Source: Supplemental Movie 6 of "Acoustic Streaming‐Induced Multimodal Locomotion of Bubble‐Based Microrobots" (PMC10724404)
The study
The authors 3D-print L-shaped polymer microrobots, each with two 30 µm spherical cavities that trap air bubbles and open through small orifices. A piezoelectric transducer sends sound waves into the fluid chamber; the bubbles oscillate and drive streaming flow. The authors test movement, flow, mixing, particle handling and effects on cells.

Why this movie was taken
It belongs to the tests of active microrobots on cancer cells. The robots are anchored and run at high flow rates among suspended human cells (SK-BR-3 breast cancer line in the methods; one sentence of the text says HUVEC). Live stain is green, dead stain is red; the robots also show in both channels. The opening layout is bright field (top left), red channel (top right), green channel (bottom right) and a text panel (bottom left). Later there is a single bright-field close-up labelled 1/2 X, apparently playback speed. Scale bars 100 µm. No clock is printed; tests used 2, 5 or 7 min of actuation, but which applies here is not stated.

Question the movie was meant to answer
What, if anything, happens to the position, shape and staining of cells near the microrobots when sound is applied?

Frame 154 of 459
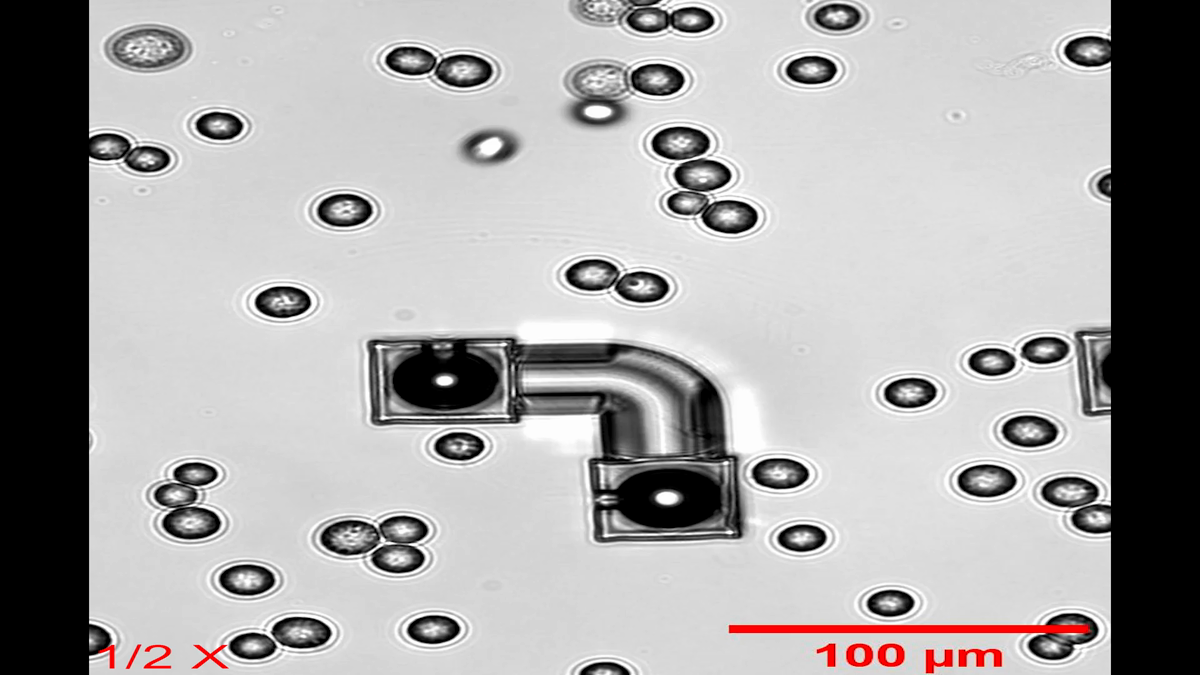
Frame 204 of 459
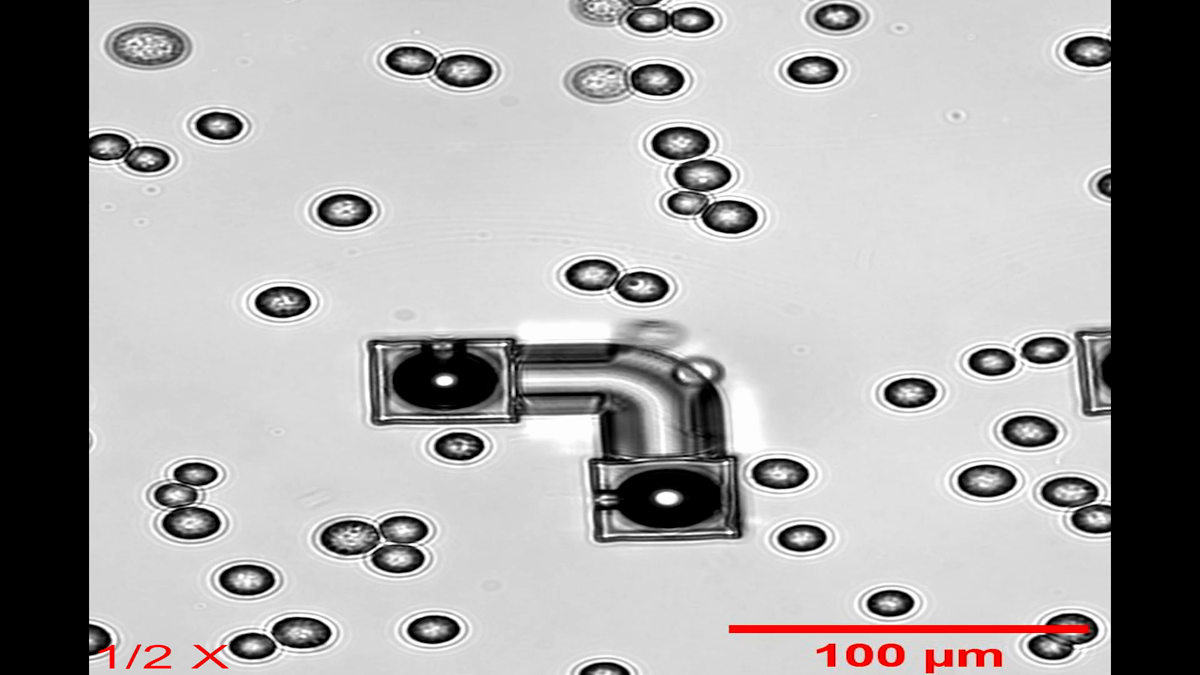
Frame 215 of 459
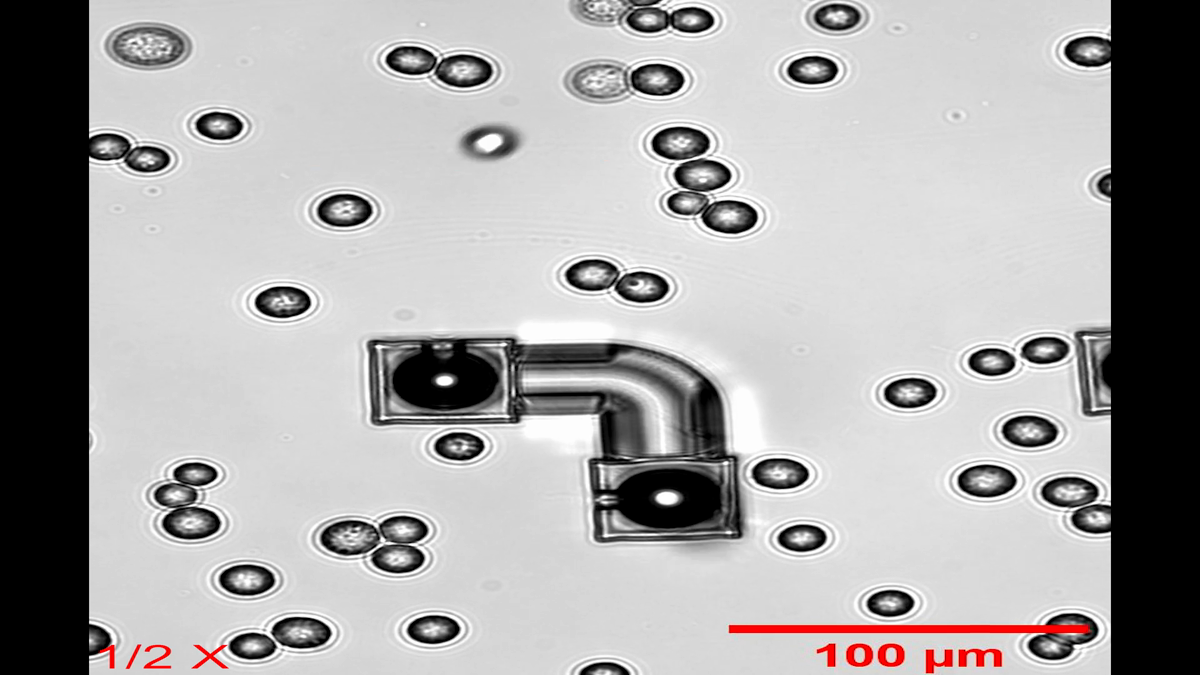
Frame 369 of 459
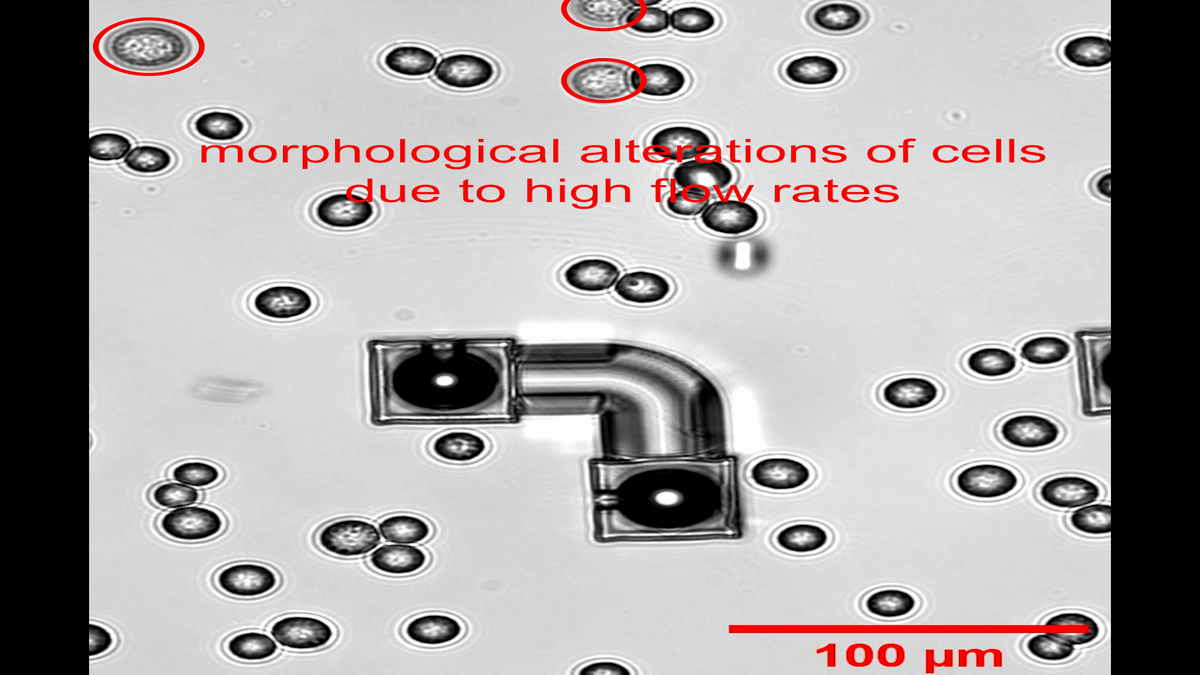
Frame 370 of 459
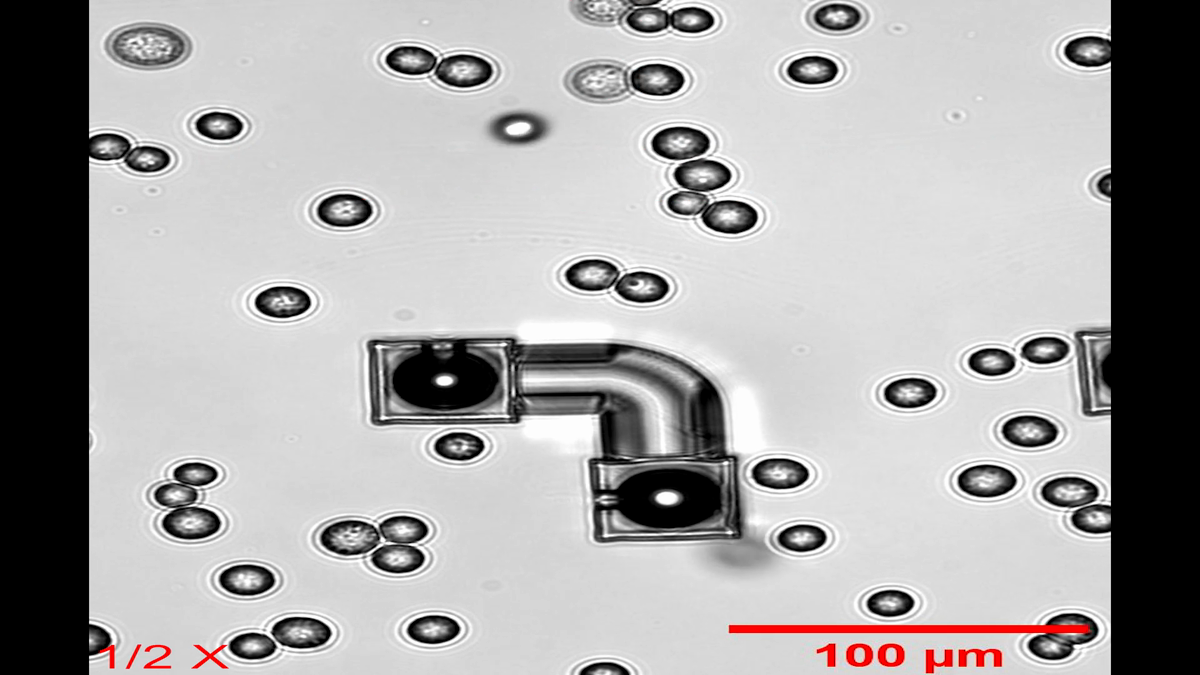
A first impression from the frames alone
One suspended body, probably a cell, repeats a jet-and-return loop and comes back whole. Seen: a bright-centred body streaks beyond the left orifice around frame 208, follows a slow outer curve, passes over the four-cell chain and heads for the bend. It makes the fast pass again around frames 420-423, about 31 recorded images later, with a nearly identical streak. It rounds up bright-centred after each pass. Inference: a steady closed vortex gives one cell repeated brief high-shear exposures with long rests, so a cell could be dosed by number of laps. Known from other work: plasma membranes hold stored area and can repair small holes, so surviving a pass does not exclude a transient leak. The body is too fast to see over the cavity, so its identity across the jump is probable and not proven.

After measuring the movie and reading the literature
One floating cell loops; its neighbour leaves
In one clip of one sound-driven microrobot, a single floating body, most likely a cell, is flung round the same loop twice about 30 images apart with no visible change of outline, while the only other sharp body on nearly the same path leaves past the second cavity.

The limits come first. This is one clip of one robot. There is no sound-off period, clock, dye in the close-up or high-speed view, so shear, leakage and dose per lap are untested.

Within those limits the observation holds. A round body about 19 µm across, within the 16-21 µm range of resting cells, travels a loop about 79 by 107 µm beside the left cavity. It drifts slowly along the outer arc, turns back at the bend, accelerates beside the arm and is thrown upward as a streak at frames 208 and 422, 2 of 2 passes seen. Images are doubled and a freeze copied from frame 186 is inserted. Corrected, laps take 30-31 images and paths agree within about 3 µm, while floor cells stay still.

Identity is probable rather than proven. In both passes one exposure holds the crescent where the body started and the streak where it ended, though the link between is invisible. In lap 2 no other sharp body is near. The body resembles itself across laps (correlation 0.94-0.99) more than it resembles its companion (0.69-0.89), a test partly confounded by background and height. A faint third body near the arm in lap 1 is the main weakness. A replay is excluded by changing surroundings.

Two points narrow the first reader's interpretation. The track is not seen to reach the orifice; its nearest visible part is about 40 µm away in projection. And a second body of the same size, about 5 µm to the side, does not turn back: it crosses the arm, appears defocused below the right cavity and drifts off. So 1 of 2 bodies recirculated. A different streamline or a collision could explain this.

The likely cause is acoustic streaming: beads make nested loops beside one cavity at 145 kHz and in Figure 5. The movie panel already says cells are pushed away or trapped in a vortex flow; the text, Figures 6B, S22 and S23 give setup, death and staining only. Lap dosing is not favoured by Figure 6B-iii, where dead-cell values at 2, 5 and 7 min overlap, although leakage short of death was not measured.

Cells orbiting in bubble vortices, sheared, permeabilised and kept alive with controlled dosage, are known (PMC8728830). What is left is a clear single-cell example and one pair with different fates: real, mostly ordinary, and worth a dye-based high-speed repeat.

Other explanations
1) Successive different bodies on one streamline. For: A precedes B; C is near the arm in lap 1; the fast path is not resolved. Against: one sharp body in and out in lap 2, both marks inside one exposure, B-B correlation 0.94-0.99 against 0.69-0.89 for B-A. About 6%.
2) Replayed clip. For: there is an inserted copied freeze. Against: A is absent in lap 2, its blob drifts on continuously, other bodies enter, path shifts 1-3 µm. Under 2%.
3) Gas bubble or debris. For: bright centre, no stain. Against: size and dark ring match nearby cells. About 8%.
4) Radiation force rather than streaming as main cause. Against: 2 µm tracers make similar loops. About 10%.
5) For the parting of A and B: different streamline or height, or a push when they overlap in projection at 200-202. A is 4-6 µm off B's path beforehand, which favours the first; a collision cannot be excluded with one pair.

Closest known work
All passages opened, none read in full.
PMC8728830 (AESOP), nearest: cells orbit in bubble-driven streaming vortices, are sheared near the oscillating interface, become permeable, stay over 80% viable, with controlled dosage. Same: orbit, repeated shear with survival, dosing idea. Differs: channel side cavities, populations, electric field; no single-cell lap count in the passages read.
PMC8295982: one particle followed for two turns of a vortex at an embedded bubble. Differs: particle, not a cell.
PMC4814581: HeLa cells trapped and rotated by bubble microvortices, about 99.2% survival. Differs: spinning in place.
PMC10899490: cells held on bubbles and sonoporated. Differs: no orbit.
PMC5766267: lysis by laser-made bubbles; unconfined cells escape the streaming. Relevant to A.
PMC10724404: the source.
Left as new: only the single-cell lap record at a free-standing two-bubble robot and one instance of neighbours parting.

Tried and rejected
Replayed clip: rejected. Identity swap: unlikely, tested by B-B against B-A correlation, which is confounded by background and height. Steady spiral: no trend in arc height over three laps. Tracker errors: it jumped to body A at 204-206; those points were not used for lap times. First S5 projection had mislabelled, mixed segments and a sparse cross-correlation field; repeated within the 145 kHz segment only. Wide-field panel: too little resolution to follow laps at other robots. Speed in mm/s: not claimed. First reader's 'about 31 images': agrees between streaks only after allowing for the missing image.

